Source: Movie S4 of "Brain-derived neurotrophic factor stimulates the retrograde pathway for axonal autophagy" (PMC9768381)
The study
The authors use live imaging of primary mouse neurons to ask how the neurotrophin BDNF affects autophagy in axons, and whether autophagosomes carry BDNF.

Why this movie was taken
It belongs to a two-channel comparison of autophagosomes and BDNF cargo after short or overnight incubation; this is the overnight case (16-23 h). It shows one axon of a cultured cortical neuron (8-9 days in vitro) from a GFP-LC3 transgenic mouse, diluted among non-transgenic neurons. Top panel: GFP-LC3, whose puncta mark autophagosomes. Bottom panel: BDNF linked to quantum dots (Qdots-605), with the same axon outlined in white; a yellow line separates the panels. Both are shown in grey. Right is retrograde (towards the soma). Spinning disk confocal, one frame every 2 s for 5 min, played at 30x real time. Scale bar 3 µm. No clock is printed.

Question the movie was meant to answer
How do GFP-LC3 puncta and BDNF-Qdots behave in the axon over time, and what is the relation, if any, between their positions and movements?

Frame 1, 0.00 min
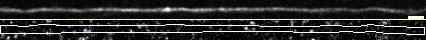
This is a stretch of cortical axon roughly 80 µm long, in which autophagosomes form, pick up cargo and are carried toward the soma. LC3 is diffuse in the cytosol until it is conjugated to lipid on autophagosome membranes, so GFP-LC3 shows both the axon shaft and brighter puncta. In axons generally, autophagosomes arise mostly at distal ends, then travel retrogradely on microtubules by dynein, fusing with late endosomes and lysosomes and acidifying on the way. BDNF binds TrkB, is internalised, and can travel in signalling endosomes by the same motor. After overnight incubation, BDNF-Qdots have had time to pass through this endolysosomal route, and the test is whether they end up sharing a compartment and a path with autophagosomes.

At the start, most LC3 is diffuse along the shaft. One strong punctum, probably an autophagosome, stands out, with a fainter one just to its somal side and another weak candidate further toward the soma. The extra signal on the strong punctum's distal flank could be a second, unresolved organelle. BDNF-Qdots lie both within and outside the outline; those outside probably sit on unlabelled neighbouring neurites or the substrate, so overlap alone proves little. No prominent Qdot coincides with the strong punctum, and a single frame cannot show which structures move.

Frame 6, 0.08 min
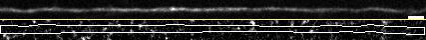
The strong LC3 punctum is being carried toward the soma, which supports reading it as an autophagosome under motor transport. It creeps at first, then takes a larger step, for about 1 µm in roughly 5 s, probably dynein working against opposing motors or tethers. It also looks dimmer, but a focus change could explain that as easily as any change in LC3. The weaker candidates nearer the soma do not persist as distinct puncta, so they may have been uneven cytosolic LC3.

In the outlined axon, a BDNF-Qdot carrier well distal to this autophagosome also moves somaward, covering about 3 µm in its last two steps. It outpaces the LC3 punctum and has no distinct LC3 punctum with it, so it is probably in a signalling endosome or other LC3-poor compartment. Another Qdot, on the somal side, appears to shift distally, though blinking and neighbouring spots make its identity uncertain. So far BDNF and the autophagosome move separately.

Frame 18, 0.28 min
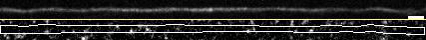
The autophagosome has switched from creeping to a sustained dynein-like run and then to a pause. The LC3 punctum travels about 7 µm toward the soma in roughly 8 s, near 0.9 µm/s, then barely moves for the last 4 s. The stop could come from opposing kinesin, a microtubule end or obstacle, or contact with another organelle; the movie cannot distinguish these. Its brightness recovers during the run and falls again during the pause, so the earlier dimming was probably focus or orientation rather than lasting LC3 loss.

The distal BDNF-Qdot carrier, probably the one followed before, lingers for about 6 s and then runs some 7 µm somaward in 6 s, peaking near 1.6 µm/s. It starts as the autophagosome is slowing, and the gap between them narrows to about 12 µm. No distinct Qdot accompanies the LC3 punctum, and no distinct LC3 punctum accompanies the Qdot. The two cargoes therefore share a direction but move independently, probably with separate motor sets.

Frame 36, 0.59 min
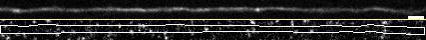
The autophagosome resumes its run toward the soma, so the pause was a brief transport stall rather than capture or delivery. After about 3 s more at rest, the LC3 punctum covers nearly 9 µm in the next 15 s, mostly at 0.5-0.75 µm/s, and slows at the end. It passes stationary Qdots at the outline's edge without visibly taking any along; these may belong to neighbouring neurites.

The BDNF-Qdot carrier behind it, probably the same one, moves about 11 µm in uneven bursts. It nearly stalls twice, then covers almost 5 µm in 4 s (about 1.2 µm/s on average, faster in the last step). Its gap to the autophagosome widens and then shrinks to about 9-10 µm, so their motion is not coupled.

A second probable autophagosome enters from the distal axon and advances more slowly, near 0.3 µm/s, again without a distinct Qdot. This fits distal formation followed by retrograde transport, though its origin lies out of view.

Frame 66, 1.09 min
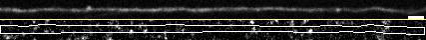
Both LC3-marked autophagosomes keep travelling toward the soma, and the BDNF carrier gains on the leader without joining it. The lead LC3 punctum covers about 15 µm in 30 s, mostly at 0.4-0.6 µm/s with one burst near 0.9 µm/s. It passes stationary Qdots near the outline without stopping or visibly taking one along.

The follower advances some 13 µm, faster than its entry speed suggested. The distal LC3 signal briefly resolves into two puncta, one advancing while a weaker one lags and fades into the shaft signal, so more than one autophagosome probably entered.

The BDNF-Qdot probably covers 19-20 µm, including a run near 1.4 µm/s that overlaps the leader's burst. That timing could be chance, since their speeds differ and their gap falls to about 5 µm. The carrier's final position coincides with a stationary Qdot that looks brighter, making its identity uncertain. Neither shows a lasting partner in the other channel, which favours separate compartments on a shared route.

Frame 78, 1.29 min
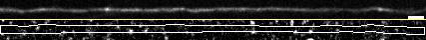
The BDNF carrier approaches the lead autophagosome but does not join it, supporting separate transport. A Qdot emerges on the somal side of the stationary one, which remains, so the earlier overlap was probably a pass-by. It runs about 5 µm in 6 s (0.8-0.9 µm/s), then stays almost still for the last 6 s. The lead LC3 punctum advances about 8 µm in 12 s at a varying pace. Their gap narrows to just under 5 µm, then widens to about 8-9 µm when the Qdot stalls. The leader finally lines up with Qdots already present around the outline, so that overlap does not show shared cargo.

The following autophagosome barely moves for 4 s, advances nearly 3 µm in the next 4 s, then almost stops. During this move its LC3 signal briefly resolves into two neighbouring puncta, then becomes one compact, brighter punctum. Two autophagosomes may have met or fused, but close overlap or a turning elongated organelle would look similar. No distinct Qdot travels with it.

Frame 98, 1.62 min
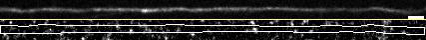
The lead autophagosome completes its passage through this stretch of axon, while the follower leaves its near-stall and resumes dynein-like transport toward the soma. The lead LC3 punctum covers about 5 µm in 7 s, speeding up to roughly 0.9 µm/s, then fades at the somal edge of the view, so its later fusion or acidification cannot be followed.

The follower barely moves at first, then accelerates to about 0.6 µm/s, slows to half that, and speeds up again, advancing about 7 µm in 20 s. Its LC3 signal becomes brighter and alternates between elongated and compact, yet travels as one unit. That is compatible with two fused or tethered autophagosomes, but also with one turning, elongated organelle. It passes a stationary BDNF-Qdot at the outline's edge, which stays behind, so this overlap reflects proximity rather than shared cargo.

The earlier BDNF carrier also restarts and keeps its own schedule. Its Qdot leaves the near-stall and covers about 12 µm in 20 s, at up to 1.3 µm/s and more slowly while it crosses a group of stationary Qdots. It trails the lead LC3 punctum by about 9 µm when that leaves the view and has no distinct LC3 partner, so the two use the same axon in series without joining.

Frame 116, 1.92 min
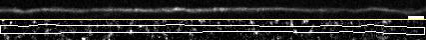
A faster LC3 organelle catches the stalled follower, and LC3 signal then leaves on the somal side while a punctum remains at the stall site, so the meeting ends in separation rather than lasting fusion. The bright follower covers about 4 µm in 6 s, then holds nearly one position for about 10 s. A weaker LC3 punctum, at first almost 9 µm behind, comes up at roughly 1.2 µm/s and merges with its signal. A long, double LC3 signal next emerges ahead, running near 1 µm/s. The punctum at the stall site then restarts with a step of about 1.5 µm in 2 s, ending some 7-8 µm behind. The simplest reading is that the faster organelle overtakes, perhaps joined by part of the elongated follower, but identities are lost during the overlap.

The hold could reflect a local tether or an unfavourable balance of motors. The faster organelle passes the same place without stopping visibly, which argues against a complete block of the track.

A BDNF-Qdot inside the outline was already near the stall site before the follower arrived. It stays within about 0.5 µm of it during the hold and shifts somaward as the hold ends. This is a close contact, but the Qdot was not brought there by the autophagosome, so shared cargo is not shown.

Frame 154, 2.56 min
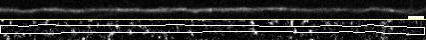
The LC3 organelles separate because each moves at its own pace toward the soma. The double signal in front resolves into two: one stalls for about 6 s and then covers about 10 µm in uneven steps, while a faint one runs ahead at roughly 1.3 µm/s for some 12 s before slowing and becoming diffuse. At least two closely spaced organelles were therefore present in front, which weakens the earlier suggestion of fusion. The brighter trailing autophagosome advances about 6 µm and is stalled for the last 14 s, probably reflecting an unfavourable local balance of motors or a tether. One stalling while another keeps going argues against an axon-wide halt.

A BDNF-Qdot inside the axon, probably a second carrier, runs about 13 µm toward the soma in 24 s, with steps near 1.2 µm/s, and then slows sharply. For about 10 s a faint, diffuse LC3 signal lies within roughly 1 µm of it. That signal was there before the Qdot caught up, and the Qdot then moves beyond part of it. Passing is the likelier reading, but brief shared movement cannot be excluded.

Neither of the two distinct autophagosomes has a travelling Qdot. They pass Qdots at the outline that stay behind.

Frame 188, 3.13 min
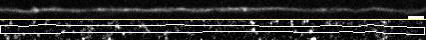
Autophagosomes keep arriving from the distal axon and alternate between runs and stalls independently. A new, strong LC3 punctum enters, advances slowly, makes a step of nearly 4 µm in 6 s, then hardly moves for the last 11 s. A fainter candidate ahead of it lingers, then runs toward the soma at up to about 1 µm/s, leaving the stalled one behind, so it is probably a separate, weakly labelled organelle.

The mid-axon autophagosome that had stalled stays put for another 17 s, then covers about 6 µm in the next 17 s. A stall of about 30 s was therefore reversible, favouring a temporary tether or motor tug-of-war over permanent anchoring. The leader does the opposite, moving 7-8 µm in 17 s and then nearly stopping, which points to control at each organelle or its local track.

Most bright BDNF-Qdots near the outline remain in place. The probable BDNF carrier that had run toward the soma now only creeps, by about 3-4 µm in the whole interval (near 0.1 µm/s), with no distinct LC3 punctum beside it. None clearly travels with a moving LC3 punctum, so this interval again gives no sign of shared cargo.

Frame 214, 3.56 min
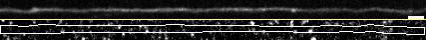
The mid-axon autophagosome keeps working toward the soma while the newly arrived distal one stays stalled, so run and stall are still set at each organelle or its local track. The released LC3 punctum first advances haltingly, about 3.4 µm in 17 s with one pause, then accelerates and covers nearly 6 µm in the last 9 s, reaching roughly 0.9 µm/s. This looks like dynein gaining the upper hand after a hindered stretch.

The distal LC3 punctum has not advanced for over 30 s and becomes less compact, perhaps through rotation or defocus. It sits near a bend in the axon, so a local obstacle or varicosity is possible. The fainter LC3 organelle that left it behind keeps running, some 30 µm in 26 s (about 1.1 µm/s), and closes to about 7 µm behind the mid-axon autophagosome. It is dim enough that single positions are uncertain. The former leader jitters, then fades into the shaft signal.

The moving autophagosome leaves one group of stationary BDNF-Qdots behind and ends level with others that were already there. A Qdot becomes visible at the outline's edge near where it had paused, but stays there when it runs. A Qdot beside the stalled punctum lies outside the outline, so their shared immobility does not show shared cargo.

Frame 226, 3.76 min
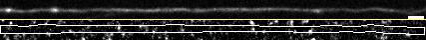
The distal autophagosome escapes its stall of more than 30 s and resumes transport toward the soma, so whatever held it at the bend was again temporary. Its LC3 punctum barely shifts for 2 s, then covers nearly 4 µm in the next 10 s, mostly at 0.3-0.5 µm/s. It becomes compact and bright again as it moves, so the earlier blurring was probably rotation or defocus rather than LC3 loss. The BDNF-Qdot beside it stays behind, so their shared immobility was probably coincidental.

Another strong LC3 punctum, probably a further autophagosome, enters from the distal axon in the last few seconds, ending nearly 9 µm behind the first, with no distinct Qdot moving with it.

The autophagosome nearer the soma does the reverse: it makes one step of about 2 µm in 2 s, then slows and nearly stops, fading partly into the shaft signal. The fainter LC3 organelle behind it probably keeps running at about 0.9 µm/s and closes from about 7 µm to less than 1 µm, so again one moves while the other is held. The slowing autophagosome passes a stationary Qdot without moving it, so separate cargo remains the better reading.

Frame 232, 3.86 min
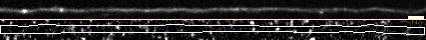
The newest distal autophagosome keeps running toward the soma while the two ahead of it brake, so their spacing shrinks because each has its own motor state. Its LC3 punctum hardly moves for the first 2 s, then covers about 3 µm in 4 s, reaching roughly 0.8 µm/s. The one in front, recently freed from the bend, slows and stops after about 1.3 µm, and the gap narrows from nearly 9 to 7 µm. Both dim together for a moment, which suggests focus rather than LC3 loss. The autophagosome nearer the soma takes one step of just under 1 µm, then stays put.

The trailing punctum passes a bright BDNF-Qdot beside the outline, which stays behind. Farther along, a Qdot at the axon's edge, already set apart from its stationary neighbours, shifts about 2 µm somaward in the last 4-6 s, with no distinct LC3 punctum alongside. It could be a BDNF carrier taking a short step on its own.

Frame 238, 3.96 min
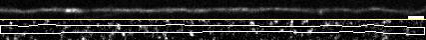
The newest distal autophagosome catches up with the one ahead because it is in a fast dynein-like run while its neighbour is only leaving a pause. Its LC3 punctum covers about 8 µm toward the soma in 6 s, reaching roughly 1.6 µm/s in the first and last steps and about 0.9 µm/s between them. The front punctum stays still for 2 s, then moves about 2-3 µm, so the gap shrinks from 7 to just over 1 µm. The front one restarts while still 3-4 µm ahead, so contact did not trigger its release. The two signals end side by side but remain distinguishable. This is an encounter that could lead to tethering, fusion or simple passing, and it does not yet show which.

The autophagosome nearer the soma stays stalled. The catch-up ends beside BDNF-Qdots that were already there, and none travels with the fast punctum. The possible BDNF carrier at the axon's edge advances only about 1 µm more and slows, still with no distinct LC3 punctum beside it, so its movement was a short step rather than a sustained run.

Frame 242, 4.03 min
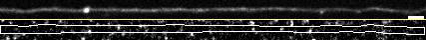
The two distal autophagosomes come together and move on toward the soma as one unit, so the encounter has gone beyond two neighbours lying side by side. Their LC3 signals first merge into an elongated, brighter body, which then becomes a single compact punctum. The pair advances about 2.5-3 µm in 4 s, slowing from roughly 0.9 to 0.5 µm/s, with no second punctum left behind. Fusion or tight tethering would explain this. However, the faster organelle may simply be overlapping its neighbour while passing it, and focus could add to the brightness. Whether the signals separate again will help distinguish these.

The autophagosome nearer the soma remains stalled, so the renewed movement is still local. A BDNF-Qdot becomes visible at the outline's edge, within about 0.5 µm of the merged LC3 punctum, but only at the end. Blinking or chance proximity could explain it, and only continued movement together would support shared cargo.

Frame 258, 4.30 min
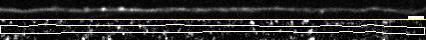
The two distal autophagosomes separate again, so their apparent merger was an overlap or a brief tether, not fusion. A bright LC3 punctum stays where they had coincided for roughly 13 s. Another, somewhat elongated, leaves toward the soma at about 0.6-0.8 µm/s and opens a gap of some 5 µm before stalling for several seconds. Its early speed would fit the faster organelle passing its neighbour, but their identities were lost while they overlapped. The rear punctum then restarts, covering about 3 µm in a single step at over 1 µm/s, while the front one advances only just over 1 µm. A dimmer LC3 punctum remains at the stall site, so three organelles may have overlapped there, or one may have divided. Each body that separates keeps its own motor state.

The BDNF-Qdot near the merged punctum stays by the stall site, and no distinct Qdot goes with the rear punctum when it runs. The front autophagosome ends beside another Qdot that was already there. Neither contact supports shared cargo. The autophagosome nearer the soma remains stalled.

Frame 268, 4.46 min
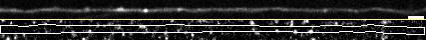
The rear distal autophagosome overtakes its stalled neighbour, so a second close encounter ends in passing rather than fusion. The compact LC3 punctum closes the 3-4 µm gap at about 1 µm/s in its first step, overlaps the elongated one into a single bright body, and emerges about 2 µm beyond it. The elongated body stays put. Their different shapes make a swap of identities unlikely, and passing without capture suggests separate tracks or room to slip by. The overtaker covers nearly 8 µm in 10 s, slowing to about 0.5 µm/s. A faint LC3 punctum also runs ahead at roughly 0.9 µm/s, starting just somal to the elongated body, which may therefore have contained two organelles.

The stalled autophagosome nearer the soma barely shifts, but a weaker LC3 punctum about 7 µm beyond it moves distally, by about 2 µm in 8 s. Transport here is therefore strongly biased toward the soma but not strictly one-way, and kinesin on the same organelle could explain the reversal.

A BDNF-Qdot remains by the stalled elongated body. Another, already at the outline's edge, brightens as the overtaker arrives. Its slight apparent shift is no larger than flicker, so shared transport is still not shown.

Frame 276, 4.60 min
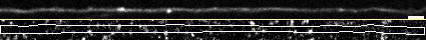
The autophagosome nearer the soma breaks out of its stall of more than 35 s, so this hold was also reversible. Its LC3 punctum shifts by less than 1 µm, pauses, then advances about 2 µm in the last 4 s.

The overtaking autophagosome keeps moving without its neighbour, confirming that it passed rather than fused. It covers about 4.4 µm in 8 s, slowing to 0.2 µm/s and then running at 0.8-0.9 µm/s, as expected if dynein is intermittently hindered. The elongated body stays where it was passed, so its restraint is probably its own or on its local track. The fainter LC3 punctum ahead covers nearly 7 µm, peaking near 1.2 µm/s. Its sustained directed path strengthens its reading as a separate organelle.

The BDNF-Qdot by the elongated body remains, while the one that brightened beside the overtaker dims near its old position instead of leaving with it. That earlier contact was therefore probably chance proximity plus blinking, and no shared transport appears.

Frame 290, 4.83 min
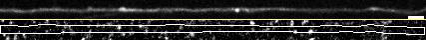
The overtaking autophagosome enters the longest uninterrupted dynein-like run of this late stretch. Its LC3 punctum covers nearly 13 µm toward the soma in about 14 s, holding close to 1 µm/s before slowing in the last steps. The elongated body it left behind still does not advance, so the two organelles differ in motor engagement or local restraint, not in the state of the whole axon. The fainter LC3 punctum ahead slows almost to a stop, letting the gap shrink from nearly 9 to about 2 µm. It then seems to run again just ahead, though it is hard to separate from shaft signal. This is another close approach without visible fusion.

The autophagosome nearer the soma advances about 6 µm and reaches the weaker LC3 punctum that had moved distally. Only one distinct signal continues beyond that point, so the two may have fused or tethered, although simple overlap or fading of the weaker one would look the same.

The overtaker passes a BDNF-Qdot at the outline's edge that stays behind, and the Qdot by the elongated body also remains. Farther distal, a Qdot inside the axon seems to run about 4.5 µm away from the soma in 8 s, leaving the dim LC3 punctum at the old stall site in place. BDNF cargo can therefore probably move both ways, again without a visible LC3 partner.

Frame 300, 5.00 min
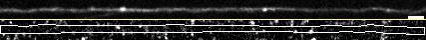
The overtaking autophagosome drops out of its long run into a brief stall and then restarts, so even a strong dynein-like run here is not maintained for long. Its LC3 punctum covers about 1.5-2 µm, slows, and is still for roughly 2 s. It then advances about 3 µm in the last 4 s, reaching 1 µm/s. The fainter LC3 punctum draws ahead during the slowdown, then blends into the shaft signal, so again there is no sign of fusion.

The elongated body remains held where it was passed, by now for nearly 40 s, and the dim LC3 punctum farther distal also stays at its stall site. The dim autophagosome nearer the soma advances 2-3 µm unevenly, mostly in the last 2 s.

The overtaker passes a bright BDNF-Qdot just outside the outline, which stays behind, as does the Qdot beside the stalled body. Across the movie, LC3 organelles stop, start and pass each other independently, and no BDNF-Qdot shows sustained co-movement with a distinct autophagosome. In this axon, overlap is best explained by proximity, though unlabelled BDNF or dark Qdots would go undetected.

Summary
Axonal autophagosomes generally form distally and are carried to the soma by dynein, fusing with endolysosomes on the way; internalised BDNF can use the same motor in TrkB signalling endosomes. Here one GFP-LC3 punctum crept, ran at about 0.9 µm/s, paused, and left at the somal end at about 1.4 min. More entered distally at about 0.45, 2.7 and 3.7 min, and several fainter LC3 puncta ran past the bright ones at about 1 µm/s. Movement was almost all somaward, at about 0.3-1 µm/s with faster bursts, broken by reversible stalls of seconds to about 40 s; one weak punctum moved about 2 µm distally near 4.4 min. A BDNF-Qdot carrier ran somaward from the start until it left the view at about 1.8 min, nearing the lead autophagosome without joining it, and a second ran about 13 µm between 2.1 and 2.5 min. Two distal autophagosomes overlapped at about 4.0 min, separated by 4.3 min leaving a dim LC3 punctum behind, and one overtook the other by 4.46 min. At the end the overtaker was still advancing while the overtaken, elongated body had been held for nearly 40 s. Each organelle therefore seems to be controlled individually or by its local track.

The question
Partly answered. LC3 puncta move retrogradely in a stop-and-go manner. Most BDNF-Qdots flicker in place, many of them at or outside the outline; a few run somaward and one probably ran distally (4.65-4.8 min). I saw no sustained co-movement with a distinct autophagosome. The first BDNF carrier approached the lead LC3 punctum but stayed about 5 µm or more behind. Qdots close to a stalled LC3 punctum (1.7-1.9 and 4.03 min) did not clearly leave with it. The nearest to an exception is the second carrier, which lay within about 1 µm of a faint, diffuse LC3 signal for about 10 s (2.3-2.45 min). In the authors' TrkB movie, by contrast, many Qdots stay with TrkB through runs and stalls, so shared transport is detectable by this kind of imaging. Overlap here is best explained by proximity. This agrees with reports that axonal autophagosomes and newly formed endosomes travel separately (PMC12005423), but other groups report TrkB-containing autophagosomes or amphisomes (PMC5385568, PMC6884526). Blinking, 2 s sampling, dense background Qdots and unlabelled BDNF limit the conclusion, and one axon cannot exclude rare shared cargo or show what is typical.

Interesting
1. Autophagosomes stalled for 30-40 s and then restarted while others ran (about 2.3-2.9, 2.9-3.6 and 3.8-4.4 min). This suggests local tethers or motor tug-of-war. I am confident of the stalls, not of the cause. Imaging microtubule ends, mitochondria and boutons together with LC3, or perturbing dynein adaptors, would test it.

2. LC3 organelles overlapped and then separated or passed without lasting fusion (about 1.75-1.9 and 4.03-4.46 min). They may use separate tracks or lack fusion competence. I am fairly confident of the last passing; identities were lost in the earlier overlaps. One meeting at about 4.7 min left only one visible signal and could be fusion. Faster, super-resolution imaging, or photoactivatable LC3 on one organelle, would test it.

3. The first BDNF carrier crossed most of the stretch in about 106 s with no distinct LC3 partner. Its average speed (about 0.6 µm/s) was close to that of the lead autophagosome (about 0.54 µm/s), but it alternated long pauses with bursts near 1.5 µm/s. It may be a signalling endosome with different motors or adaptors. Confidence is moderate for the track and low for the difference, which rests on one carrier. Co-imaging TrkB, Rab7 and LC3 in many axons, with sparser Qdots, would test it.

